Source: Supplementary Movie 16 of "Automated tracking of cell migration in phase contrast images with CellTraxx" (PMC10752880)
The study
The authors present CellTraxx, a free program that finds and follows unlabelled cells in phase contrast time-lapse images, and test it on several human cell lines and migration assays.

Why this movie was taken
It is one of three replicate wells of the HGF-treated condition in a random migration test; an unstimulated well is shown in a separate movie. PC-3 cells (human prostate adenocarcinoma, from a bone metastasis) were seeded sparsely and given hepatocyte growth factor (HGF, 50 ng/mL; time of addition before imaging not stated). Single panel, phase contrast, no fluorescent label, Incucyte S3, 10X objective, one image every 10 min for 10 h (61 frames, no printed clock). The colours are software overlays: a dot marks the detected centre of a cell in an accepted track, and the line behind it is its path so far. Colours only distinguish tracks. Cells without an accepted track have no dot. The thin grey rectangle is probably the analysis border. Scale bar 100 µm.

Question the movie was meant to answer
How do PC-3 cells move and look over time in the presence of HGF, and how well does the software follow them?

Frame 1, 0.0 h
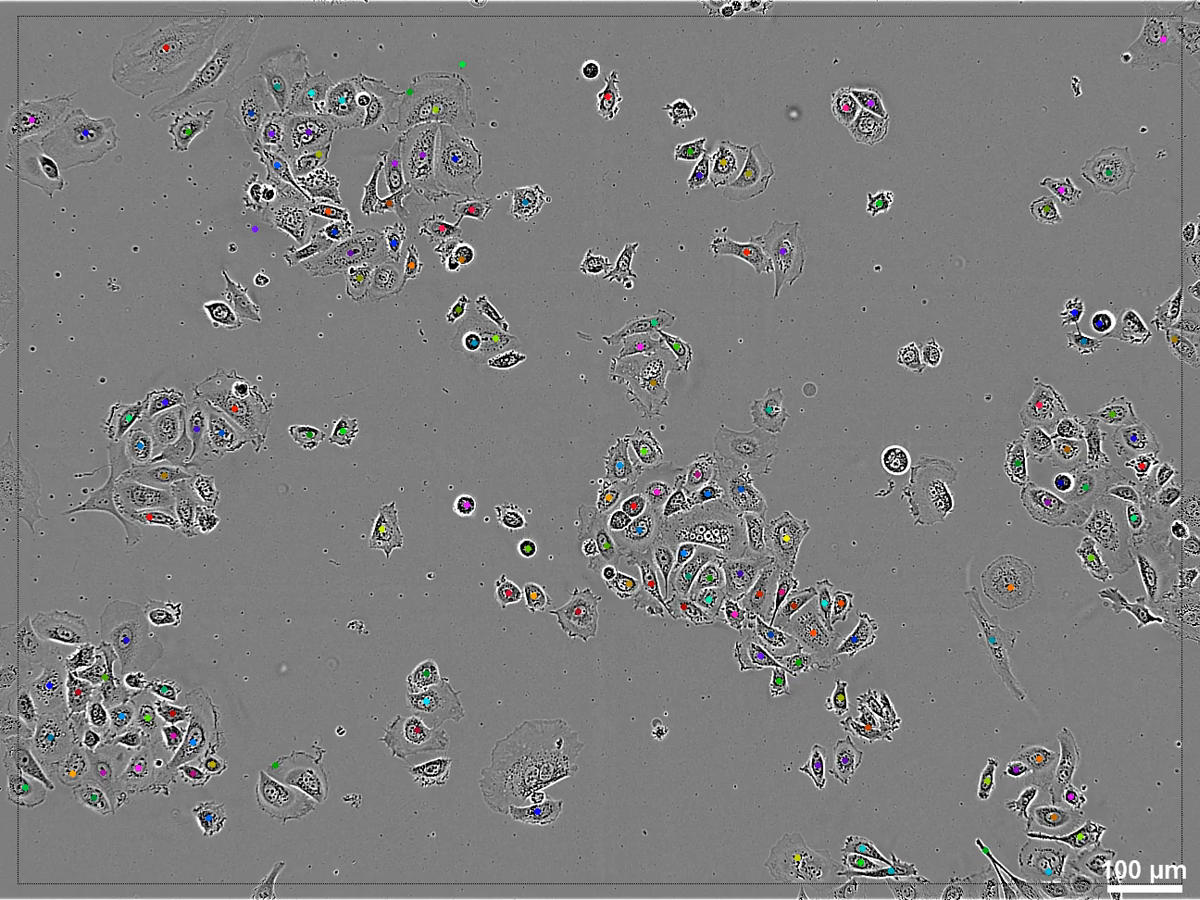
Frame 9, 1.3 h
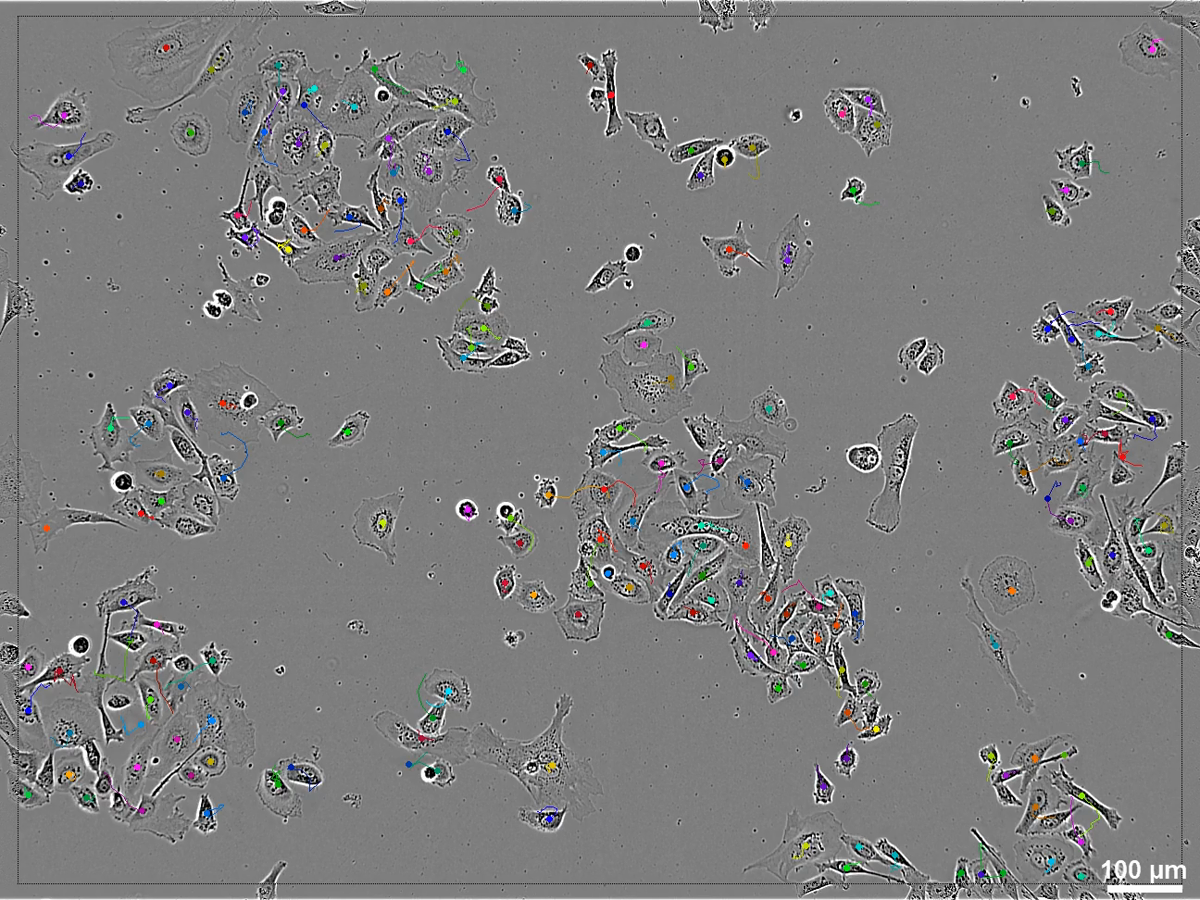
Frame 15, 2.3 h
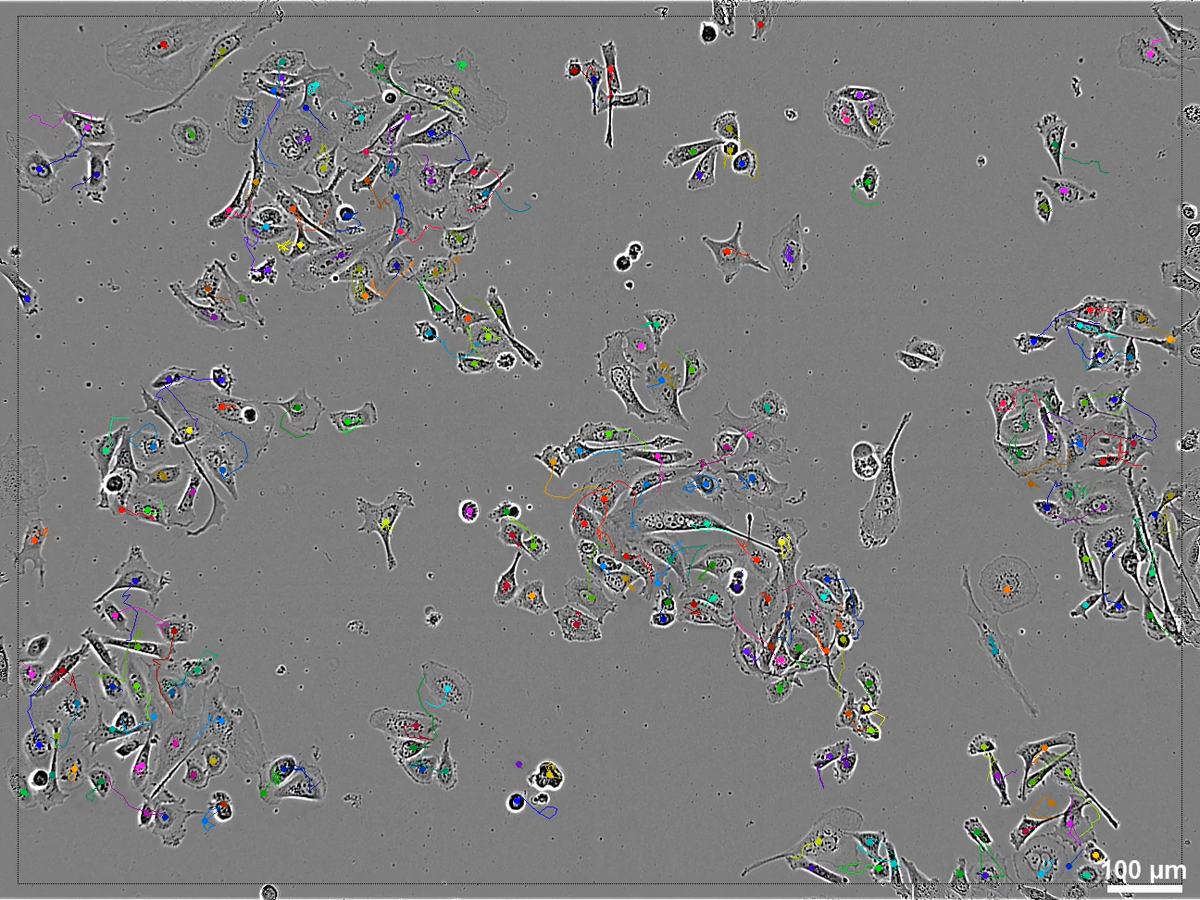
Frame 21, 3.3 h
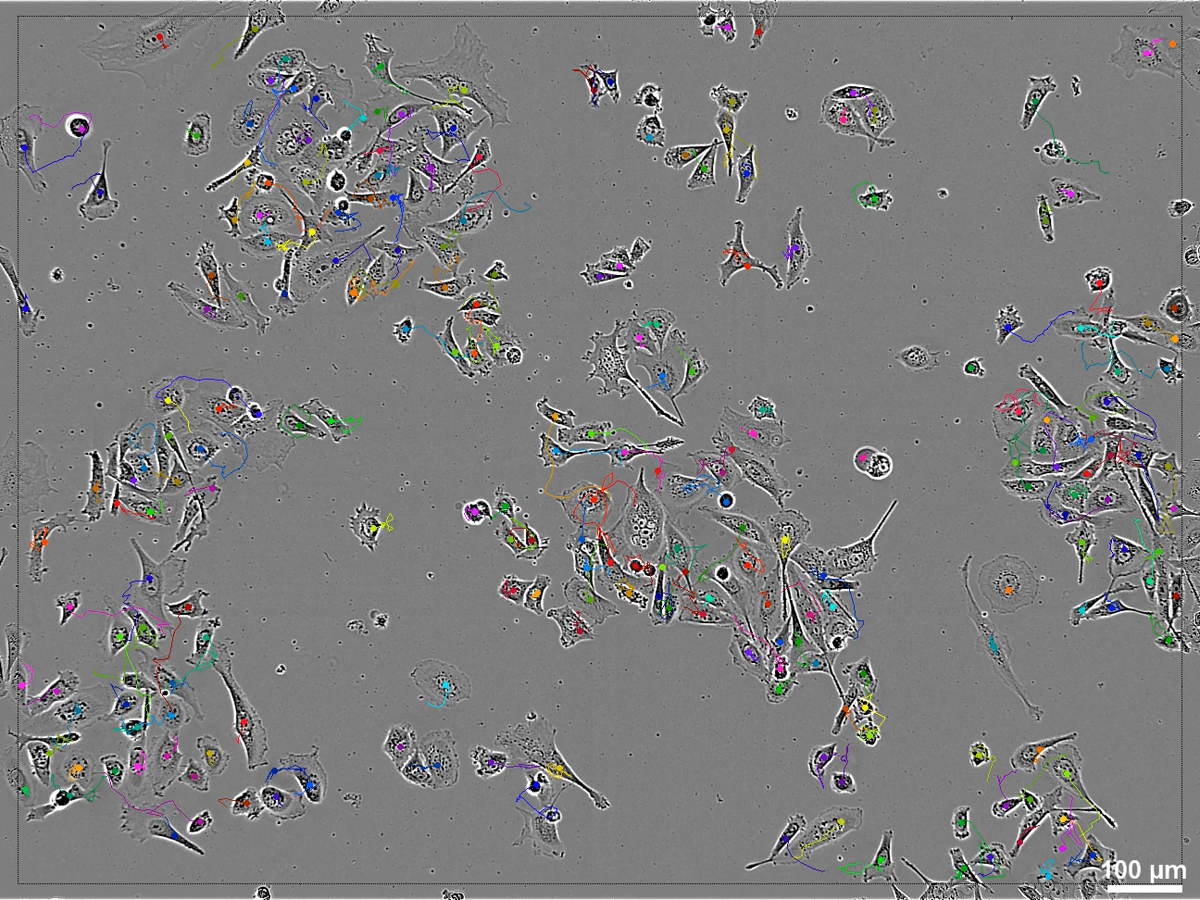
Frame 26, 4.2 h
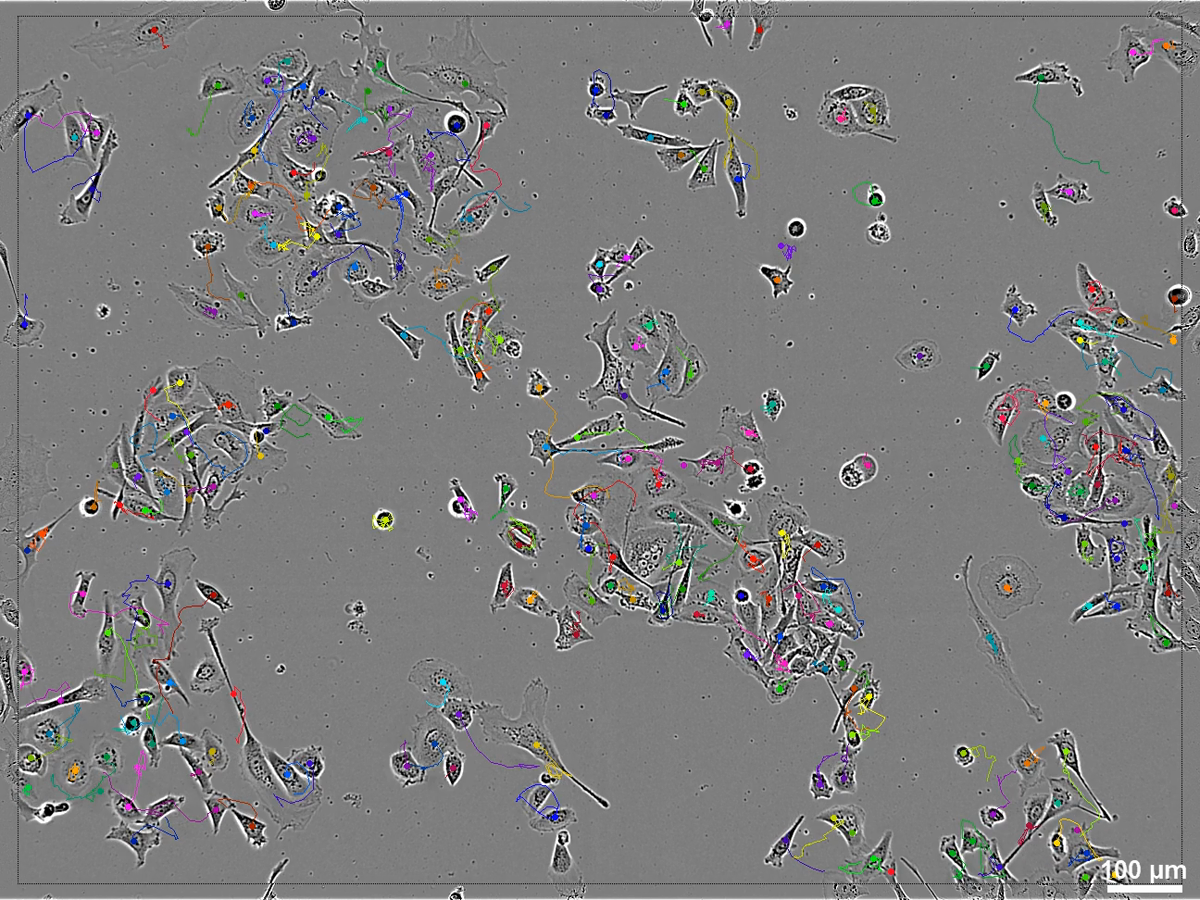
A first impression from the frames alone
A giant cell rounds and yields at least three motile products. Frames: the broad lobed cell rounds at 1.5 h, splits by 2.5 h, and at least three attached cells occupy its place by 3.3 h: a broad branched one, a small spiky one that crawls away and a flat one. A rounded neighbour stays separately visible. Established knowledge: polyploid cancer cells with extra centrosomes can divide multipolarly. Inference: this is one such division, and its unequal products remain viable and motile for hours.

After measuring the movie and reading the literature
A two-nucleus cancer cell divides into three
One giant prostate cancer cell with two nuclei rounds up and pinches into three at once, and all three products spread and crawl for hours; one similar three-way split was seen in another movie of the same cell line, where two of the three products then appear to merge.

The observation is right for the one event claimed, and the movie shows a detail the first reader did not report: the giant cell has two nuclei. What cannot be tested comes first: nothing here labels spindle poles, centrosomes or DNA, so the cause of the three-way split is inferred.

For 80 min the cell is flat and lobed with two clear nuclei. It rounds at frame 10 into the largest sphere detected in this movie, 29-32 um across, against a median of about 21 um for 103 tracked round cells. At frame 15 it cleaves into a trefoil and at frame 16 three bodies separate. By frame 21 they are a broad branched cell, a small spiky cell and a flat cell.

The proposed refutation fails. The neighbour stays visible and itself becomes two cells by frames 25-26. No other cell arrives. Debris is accounted for before and after, although in frame 16 it overlaps the third lobe. A thin strand joins the flat and broad products in frames 18-22. The spiky cell moves about 257 um net in 3.3 h. It and the broad cell are both followed to the last frame, 7.5 h after division. The flat cell crawls out of view after 3.5-4 h. So 2 of 3 products were followed to the end and 1 of 3 left the image; none divided again in view, so 'viable' means hours only.

Against a simple reading: the flat product never shows a nuclear outline. Fresh three-way daughters in Movie 10 look equally granular, so this settles nothing. 'Unequal' is by eye, as areas could not be separated.

It repeats in 1 of 2 other PC-3 movies. In Movie 10, whose legend mentions no HGF, a sphere of about equal size splits into three at frame 9; two products appear to merge by frame 18. Its nuclei before mitosis were not seen. Movie 15 gave no clear case, and its largest round cell, with one nucleus, seems to split in two. The link between two nuclei and three products therefore rests on one cell, and an HGF effect is untested.

The paper treats division only as a tracking issue, and Fig. 8 plots only motility. Spontaneous multipolar division, common among cells that failed cytokinesis or fused, is documented in other lines (PMC6721694; PMC7250578; PMC2289843). This is a well-recorded new case of a known behaviour. For tracking, it is a caution: one product never gets a track, one track starts in empty background, and one product carries two dots for seven frames.

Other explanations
1. Two-way division plus an arriving or neighbouring cell: against, three lobes before separation, strand between products, neighbour identified throughout. About 3%.
2. Two daughters plus debris counted as a third: for, debris overlaps the third lobe in frame 16; against, debris is present before and after, and the third product spreads and extends lamellae. About 2%.
3. Two nucleated daughters plus a motile anucleate piece: for, no nuclear outline in the flat product through frame 32; against, fresh tripolar daughters in Movie 10 also look granular. About 15-20%.
4. More than three poles, or incomplete cytokinesis leaving two nuclei in the broad cell: known for binucleate cells (PMC7250578); nuclei of the broad cell cannot be counted. About 20%, compatible with the main account.
5. HGF effect: one event with HGF (Movie 16), one in Movie 10 whose legend mentions none, none clear in Movie 15. Counts cannot compare rates, so an effect on frequency is untested.

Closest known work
Nearest: PMC6721694 (opened): live imaging of MGC-803 and MCF-7; spontaneous multipolar division in 0.59% and 1.37% of cells; in controls 63.6-90.9% of polyploid cells from failed cytokinesis or fusion divide multipolarly. Same: spontaneous multipolar division of such cells. Differs: other lines, heat stress the focus.
PMC7250578 (opened): newly made binucleate tetraploid DLD-1 and RPE-1 p53-/- cells mostly divide multipolarly, often with incomplete cytokinesis; progeny less viable. Same: binucleate parent, three-way split. Differs: made by drug.
PMC2289843 (opened): multipolar divisions in WiT49, SW480, HEK293 with near-random chromosome shares.
PMC13325660 (not opened; abstract): viable spontaneous multipolar mitosis.
PMC3382600 (not opened; title/abstract): multi-daughter division under confinement.
Left as new: only that it is recorded, once here and once in Movie 10, in PC-3 cells, with the motile products followed for hours. My PC-3 searches returned no PC-3 time-lapse of it, which is not proof of absence.

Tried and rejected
Segmenting separate daughters failed because touching cells merged into one region. Colour tracking of the purple dot worked in only some frames; identity was checked by eye to frame 61. A Y-shaped metaphase plate could not be read. Size as a predictor of three-way division: against, Movie 15's largest round cell appears to divide in two. The purple track begins in frame 14 at an empty spot about 30 px from the giant cell, before cleavage, so its start is a tracking error and not evidence of a cell.

